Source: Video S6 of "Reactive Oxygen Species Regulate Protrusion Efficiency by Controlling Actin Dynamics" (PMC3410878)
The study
The authors add hydrogen peroxide (H2O2), a reactive oxygen species, to PtK1 cells, an epithelial line from marsupial kidney, and examine cell migration, the movement of the cell edge and the actin cytoskeleton.

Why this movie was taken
It is part of a test of whether ERK signalling has a role in how the cell edge behaves under H2O2. UO126 inhibits MEK, the kinase that activates ERK. Serum-starved cells, here a group (island), were filmed for 15 min in medium only, then for 45 min in medium with 500 µM H2O2 and 10 µM UO126. A black frame marks the start of treatment. Single panel, phase contrast in grey levels, no fluorescent marker; 20x (x1.5) objective, one image every 20 s, 181 frames, about 60 min in all. No clock or scale bar is seen in the first and last frames. The small white diamond near the centre is not explained in the paper.

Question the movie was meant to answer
How do the outer edges of the cells behave before and after H2O2 and the MEK inhibitor are added together?

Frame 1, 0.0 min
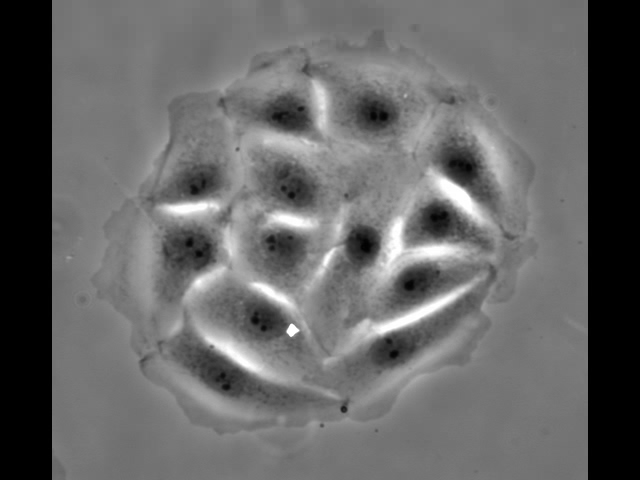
This is a small epithelial sheet of about thirteen PtK1 cells joined into one island, and only its rim cells have a free edge from which to advance. In such cells, branched actin assembly generally pushes out a thin lamellipodium, while actin flow and myosin contraction pull back from the lamella behind it. The balance of these forces, with adhesion to the substrate, decides whether an edge protrudes, retracts or ruffles. Cell-cell junctions normally confine most of this activity to the outside.

The island looks intact and well spread. Rim cells extend broad, thin, scalloped skirts with little phase contrast, next to thicker bodies that hold nuclei with dark nucleoli. Inner cells abut along bright halos, where thick cell margins meet, and the rim is pinched where neighbouring cells join. The uneven margin suggests local protrusion and retraction, but one frame cannot show motion.

These cells are still untreated, and serum starvation probably keeps growth-factor-driven ERK activity low. In other cells, H2O2 can oxidise and inactivate phosphatases, raising ERK signalling, and ERK can promote protrusion through the WAVE complex. Adding H2O2 with UO126 asks whether the edge still responds when MEK cannot activate ERK. The first 15 min serve as this island's own baseline.

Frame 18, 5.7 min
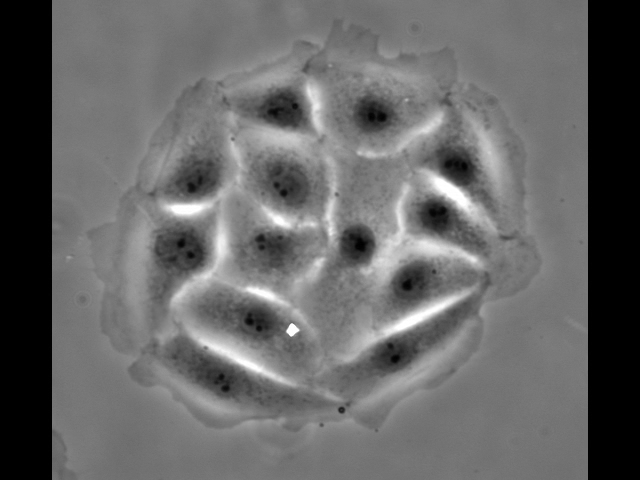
Before any treatment, the rim is mostly spreading: by 5.7 min just over half of the margin has advanced, about one seventh has drawn back, and the island covers roughly 4% more area. Each rim cell still pushes on its own schedule. The left-flank cell advances most, along its lower margin. The cell at the top sends its thin lamella outward in blunt, toothed lobes, and one shoulder grows late, between about 4.7 and 5.7 min. Its neighbour on the right flank draws in the lower part of its skirt slightly. The upper-left cell loses its outer corner but gains a new lamella along its lower flank. Nuclei in the left and central part of the island creep toward the left flank, by up to about a third of a nuclear diameter, so edge spreading comes with slow cell displacement. Actin assembly probably outpaces retraction at most edges.

The inner cells are active too. The flat central cell's borders with its upper and left neighbours gain bright halos from about 2.7 min, which suggests steeper or thicker margins there. Junctional contraction or withdrawal of overlapping lamellae could explain this; phase contrast cannot separate them. Any drug effect must therefore be judged against a baseline that is uneven and still spreading.

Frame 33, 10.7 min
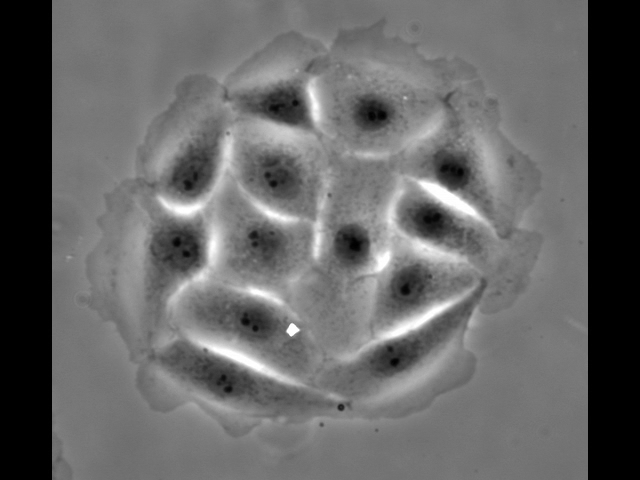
Still in medium alone, the island keeps spreading, adding about 3% more area, although several edges reverse their earlier behaviour. The small rim cell left of the top cell pushes out a broad, smooth lamella, mainly after 8 min. The left-flank cell fills in its upper margin but gives back part of the lower margin it had gained, and the right-flank cell advances where it had drawn inward. The top cell loses its tallest lobe but raises another peak, while the lower-right cell replaces its pointed corner with a broad, rounded advance farther along its skirt. Such switching within minutes suggests local cycles of actin assembly and retraction beneath the net gain, so net advance alone would not reveal a treatment effect.

Inner cells also change shape. The upper-left cell's body becomes narrower as its inner margin gains a curved halo, perhaps through contraction. Beside the central nucleus, a margin sharpens into a bright fold from about 8 to 10 min, while the halo at the lower left of that nucleus fades. Withdrawal of an overlapping lamella or local contraction could explain the fold. Nuclei keep drifting only slightly toward the left flank, so most of the change is still edge remodelling.

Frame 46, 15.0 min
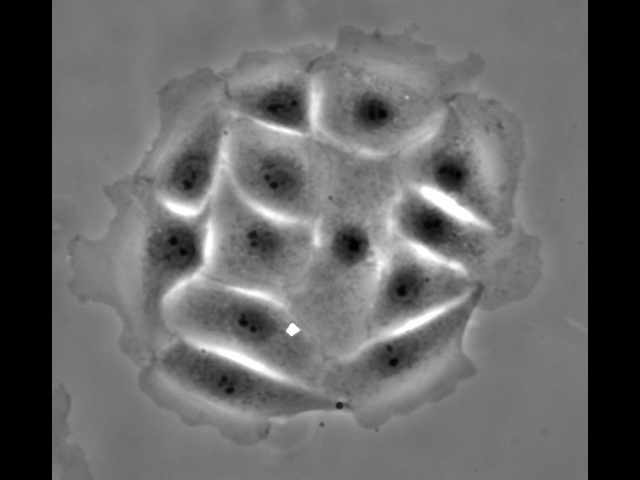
The untreated island stops gaining area at about 13 min, so its baseline ends about 8% larger than it began, with protrusion and retraction now nearly balanced and neighbouring rim cells in different phases. The left-flank cell steadily pushes a blunt lobe outward, the upper-left cell extends its outer corner, and the top cell sends a new projection from its right shoulder, mostly by 13.7 min. The small rim cell beside it loses most of the smooth lamella it had built, mainly after 12.7 min, leaving a lower, ragged edge. The right-flank cell also pulls its lower skirt back. Such switching without a treatment probably reflects local changes in actin assembly, adhesion and contraction.

The central cell's left border loses its upper halo by about 12.7 min, and the fold beside its nucleus fades by 15 min, so both features were transient. Meanwhile, the small rim cell's inner border gains a bright halo, perhaps as its margin contracts and thickens. Nuclei barely move in this interval. With no black frame seen yet, I attribute none of this to H2O2 or UO126.

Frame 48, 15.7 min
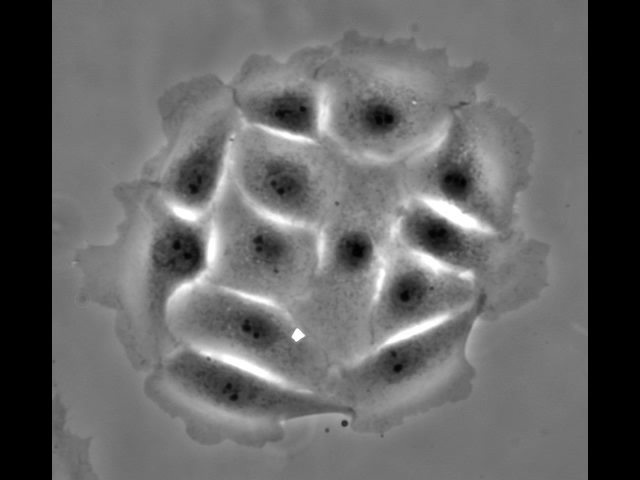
The island has now entered H2O2 plus UO126, since the skipped black frame marks their addition, but its rim has not yet responded as a whole. The rim cells keep their thin skirts, with no general collapse or surge. Edges in several places look more finely toothed, and small local gains on the upper-left and bottom-left cells sit beside a slight loss at the lower-right cell's outer corner, all within the baseline range. The nuclei shift together with debris on the substrate, so this is a displaced field after the medium change, not migration.

The clearest change is internal. The central cell's border with its lower-right neighbour sharpens from a diffuse patch into a straight halo, and the halo left of its nucleus lengthens downward. These margins have probably steepened, through contraction or withdrawal of overlapping lamellae. Fluid flow or a small refocus, which could also sharpen the granules, may contribute, and similar halos came and went before treatment, so neither compound can yet be blamed.

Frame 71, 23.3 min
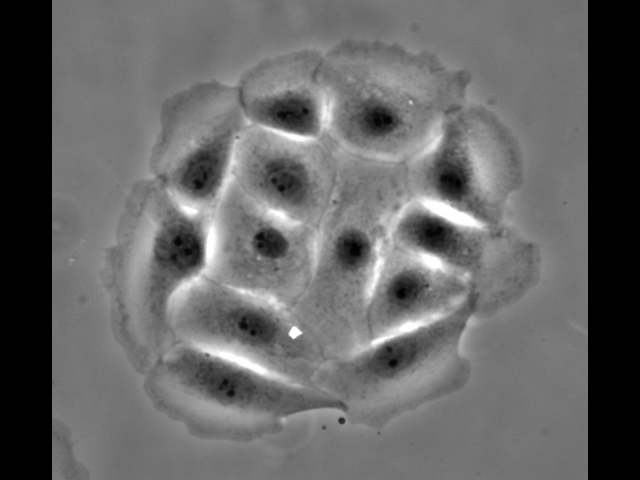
The rim is now responding together for the first time: from about 17 min most free edges lose their scallops and draw in, beyond the small field shift. The island loses about 5% of its area by 21 min and then holds, with more than half of the margin set back and under a tenth advanced. The left-flank cell takes back most of its blunt outer lobe, largely by 22 min, and rounds into a smooth skirt. The top, right-flank and right-hand edges also pull in, while the upper-left cell fills a notch. Protrusion therefore seems weaker and more even, perhaps because local actin bursts decline or contraction rises. MEK inhibition could reduce ERK-supported protrusion, but in other cells ERK also supports myosin contraction (PMC6635457), so its loss need not cause retraction. This island cannot separate MEK inhibition from H2O2 or the medium change.

Inside, several halos shorten, fade or turn ragged, including the one left of the central nucleus, so its earlier lengthening was transient. Thin dark lines appear along borders by 22–23 min, probably contacts exposed as margins flatten or overlap changes. The left inner cell's nucleus becomes darker and sharply outlined from about 18 min, perhaps as surrounding cytoplasm thins. The island stays joined, with no visible gaps.

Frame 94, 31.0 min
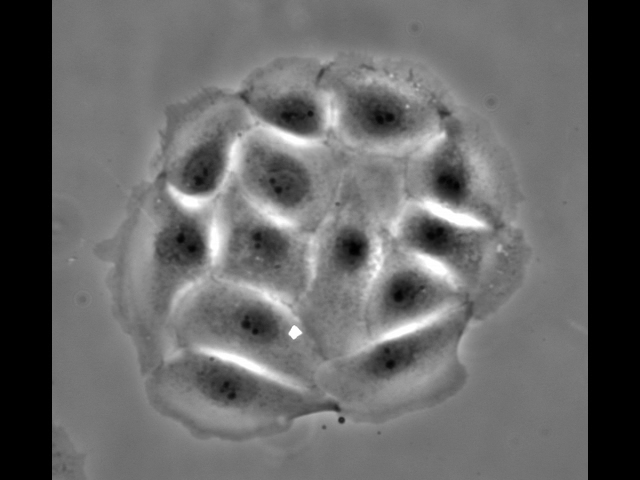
The rim pauses until about 27 min, even regaining a trace of area, and then most edges start to pull back again, now with ruffle-like remodelling. The top cell's right-shoulder projection is nearly gone by 27 min and its upper margin sinks toward a nearly stationary nucleus. Dark ridges line up just behind that edge from about 27–28 min, and small bright specks gather behind them by 29.7–31 min. The ridges are probably lifted or folded lamella; the specks could be vesicles or small blebs. The right-hand skirt also becomes speckled as it narrows. Weaker adhesion or stronger contraction could drive the withdrawal, but H2O2 and MEK inhibition remain inseparable. Local protrusion survives, since the left-flank cell extends a small pointed tip.

Cell bodies compact too: the top cell's body narrows, and the inner cell above left becomes more sharply rounded. The ragged margin below it re-forms as a smooth halo by 31 min, and the left inner nucleus loses its sharp outline, so that earlier change was transient. Junctions show no visible gaps, though rim contacts darken, perhaps as membrane bunches there.

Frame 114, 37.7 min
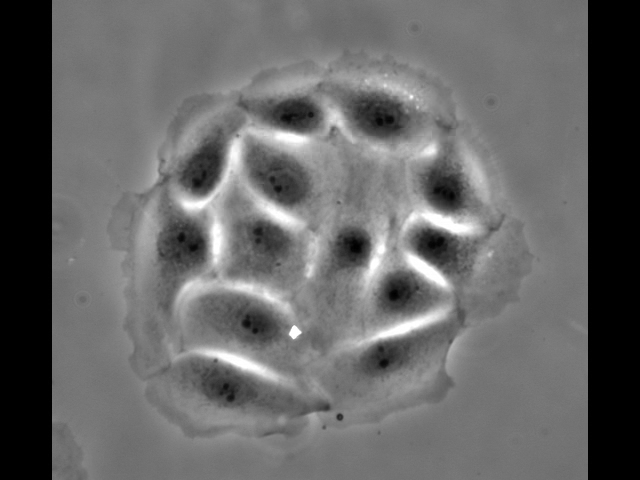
The rim withdraws further and the island reaches its smallest extent so far, about 11% below its area at the start of treatment; nearly two thirds of the margin moves inward and less than a tenth outward. The top, right-flank and lower-right edges draw in, and the remaining margin is the smoothest yet, so retraction is probably outpacing actin assembly around most of the rim. The loss slows by about 36–37 min. Protrusion persists only locally: the left-flank cell loses its pointed tip and lower margin but shows a broad upper lobe, and a thin lamella fills the bottom notch by 37.7 min. The top cell's dark ridges fade by about 36.7 min, leaving a flatter, finely toothed skirt, so that crumpling was transient. Its bright specks outlast the ridges and lie closer to the thick body, which suits vesicles carried inward better than edge blebs.

Cell bodies compact as well. The right-hand rim cell's body rounds off its inner end, where the halo wraps around it, and the ragged border right of the central nucleus becomes a straight, bright margin by about 33 min. Contraction of the bodies could thicken these margins while thin, streaked sheets remain between them. Dark lines across the upper centre fade, but no gaps appear.

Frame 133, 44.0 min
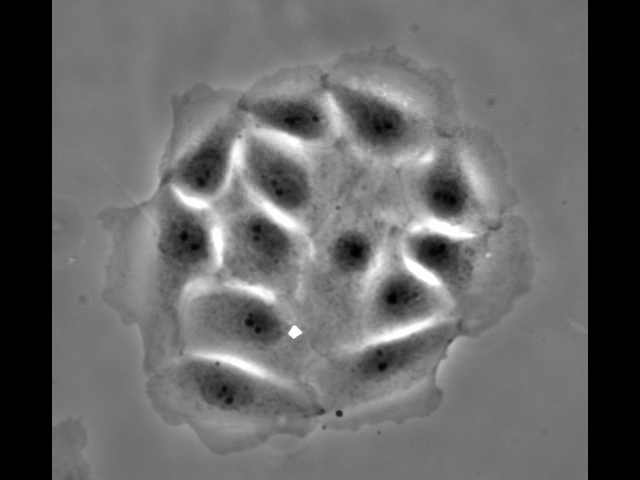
About 29 min into H2O2 plus UO126, the rim has turned from net retraction to modest protrusion, so the earlier pull-back was not a lasting loss of motility. Area stops falling at about 37–39 min and then rises, but by 44 min only about a fifth of the ground lost since treatment has been regained. The left-flank cell leads, sending out a tip by about 39.7 min that broadens into a wide lamella by 44 min while its lower margin draws in. The upper-left cell pushes out an angular lobe, mostly by 43 min, and the top, right-flank and bottom cells also advance. The lower-right corner keeps retracting, and the small rim cell gains nothing. Renewed branched actin assembly probably drives these sheets; if UO126 is blocking MEK, this protrusion does not need newly activated ERK. The movie cannot show whether MEK is inhibited or whether H2O2 drives the recovery.

The inner margins on both sides of the central nucleus lose brightness, probably as cell margins flatten or overlap. The top cell's specks dwindle, while its body tapers toward its left neighbour. Most nuclei move only slightly, though those on the right flank slip along the rim toward the lower-right cell. No gaps open.

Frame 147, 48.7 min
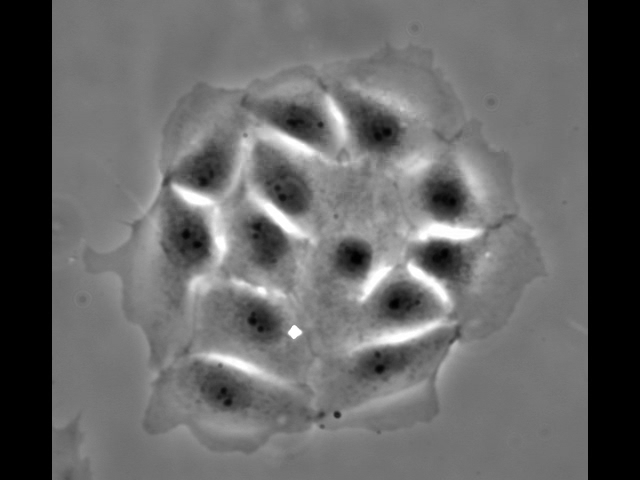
The rim's net gain slows to less than 1% of its area, because the push is now focused: broad lamellae give way to points separated by smooth, concave margins, and the island outline is the most jagged yet. The left-flank cell shows this best, as its outer tip keeps advancing from about 45.7 min while both flanks draw in, leaving a narrow process with fine spikes above it, probably retraction fibres. The right-hand cell pushes out a broad point, the right-flank cell raises a peak, and the separate cell at lower left also becomes pointed. Concave edges probably mark contraction between firmer adhesions, with actin assembly persisting at the tips. The top cell still advances along a broader front, while the upper-left cell mainly rounds off its angular lobe. Edges can thus extend about 34 min into combined treatment, though MEK inhibition itself remains unverified.

Inside, the diffuse margin right of the central nucleus sharpens by 45.7 min, then shortens into a thick bright bar, perhaps through renewed contraction. The lower-left inner cell's upper margin becomes ragged. Rim contacts between the right-hand cells darken and lengthen, without visible gaps.

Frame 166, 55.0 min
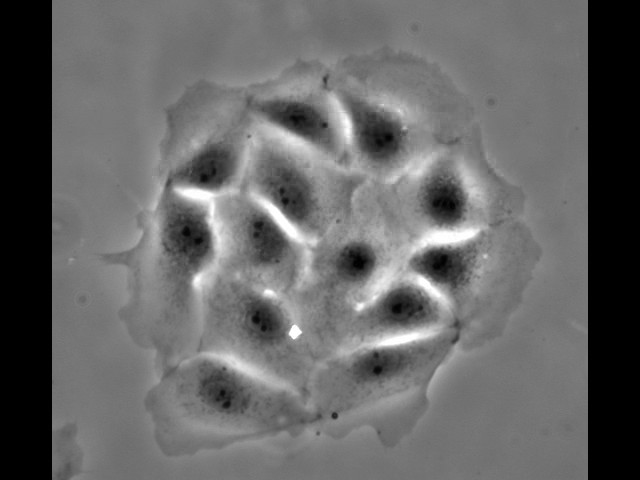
About 40 min into H2O2 plus UO126, the rim stays motile, but the pointed phase is ending: several points collapse while broad, finely toothed lamellae return beside them. The left-flank cell's process thins to a spike after about 53 min, as if its lamella withdraws along a still-attached tip, while its lower margin spreads. The right-hand cell loses its point by 52 min and becomes rounded. The bottom-left cell pulls in its lower lobe but extends its outer corner, and its neighbour sends down a new point. Actin assembly probably keeps shifting between sites; whether ERK is silent remains unknown.

Inside, a curved step appears in the flat central sheet by 52 min and creeps toward the upper-left inner cell. It is probably a lamella edge advancing over or under that cell, or that cell's margin withdrawing. The bright bar right of the central nucleus loosens into a longer, streaked band, perhaps as tension or overlap changes. Dark contacts between the right-hand rim cells fade, so their lengthening was transient.

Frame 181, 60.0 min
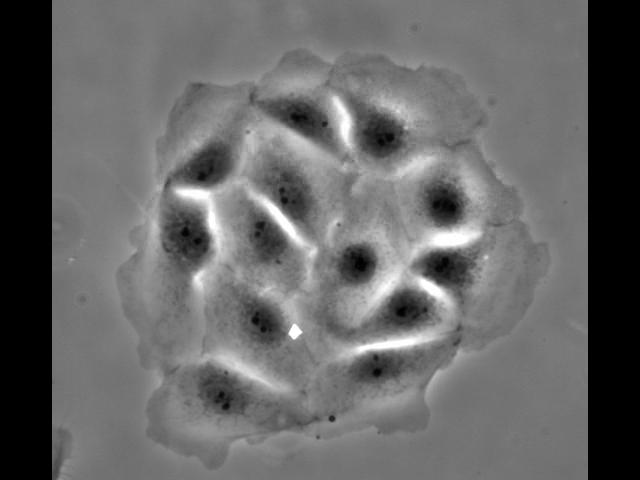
About 45 min into H2O2 plus UO126, the island ends with rim protrusion outweighing retraction, mostly as broad lamellae, and gains about 3% in area over these five minutes. The left-flank cell withdraws its spike by about 57.3 min, probably as the tip adhesion releases, then spreads its lower flank outward. The small rim cell pushes up a smooth, rounded lobe, and the top and upper-left cells also advance. The bottom-left cell extends a blunt lobe, mostly after 58 min, while its neighbour's point gives way to a lobe at the outer corner. Actin assembly probably remains strong, merely changing sites.

Inside, the band right of the central nucleus tightens into a straight halo, and a dark crescent develops around its lower end from about 58 min. The crescent joins the body of the lower-right inner cell, so that cell is perhaps extending a process there, or cytoplasm is thickening. The curved step in the central sheet shrinks.

Under combined treatment, then, the edges first drew in and later re-expanded, but regained only about half of the lost area and remained about 6% below the extent at the start of treatment, with no visible gaps between cells. Whether ERK was blocked, and what H2O2 contributed, need an ERK activity measurement and single-treatment controls.

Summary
This PtK1 island stays joined while its rim cells remodel thin lamellae. Actin assembly probably pushes their edges out, while contraction and loss of adhesion pull them back. During the baseline (0–15 min), neighbouring edges protruded and retracted out of phase, yet the island spread by about 8%, levelling off at about 13 min. H2O2 plus UO126 caused no immediate surge or collapse. Withdrawal then came in two steps: from about 17 to 21 min most edges lost their scallops and about 5% of the area was lost, and after a pause it resumed from about 27 min, with crumpled skirts and compacting cell bodies, until the island was smallest at about 37–39 min, 11% below its 15 min area. Broad protrusion had resumed at much of the rim by 44 min, although the lower-right corner kept retracting. Points formed by 48.7 min, then partly collapsed, and broad lamellae dominated at 60 min. Inner borders repeatedly sharpened and faded, probably as cell margins thickened, flattened or changed overlap. No gaps or divisions were seen. Nuclei drifted toward the left flank during the baseline, typically by about a third of their diameter, and after treatment their displacements include a slow turning of the island.

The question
The movie partly answers the question. Before treatment, edges switched locally between protrusion and retraction, with a net advance. After H2O2 and UO126 were added together, most edges smoothed and withdrew (about 17–38 min), then protruded again (about 40–60 min). At 60 min the island had regained about half of the lost area and was still about 6% smaller than at 15 min, so there was no gain over baseline. The 15, 37.7, 44 and 60 min frames show this sequence best. If UO126 worked, renewed protrusion did not require newly activated ERK. The early withdrawal cannot be assigned to either compound: in the study's vehicle-control movie several edges also drew in within about 15 min of the medium change, and in its H2O2-only movie many edges drew in first, after which several spread well past their earlier extent. One island per condition, without UO126 alone or an ERK readout, cannot settle ERK's role. In other cells ERK supports both WAVE-driven protrusion and myosin contraction (PMC6635457), so its loss could act on either.

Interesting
1. The island rotates slowly. Between 15 and 60 min its nuclei turn together by about 6° clockwise, which accounts for roughly half of their relative movement; in the baseline no clear rotation stands out. This suggests coordinated crawling through intact junctions. Treatment is not shown to cause it: the H2O2-only island turns about 7° the other way, and the vehicle-control island shows only a weak, poorly fitting turn. Nuclear tracking in many treated and untreated islands, with junctions or myosin perturbed, would test this.

2. Withdrawal and recovery are partly synchronised across the rim. The cells may share a transient contractile response and then adapt, perhaps as H2O2 is broken down, or they may be responding partly to the medium change. The pattern is clear, but the cause is speculative. Replicated vehicle and single-drug controls, H2O2 and ERK sensors, and traction microscopy would separate the possibilities.

3. Bright specks gather in the top cell just after ruffle-like ridges appear there (from about 27–28 min), lie closer to its body by 37.7 min, and dwindle by 44 min. They could be macropinosomes, which in other cells form when membrane ruffles close or collide (PMC8355319); my confidence is low. Fluorescent dextran uptake with membrane imaging would test this.

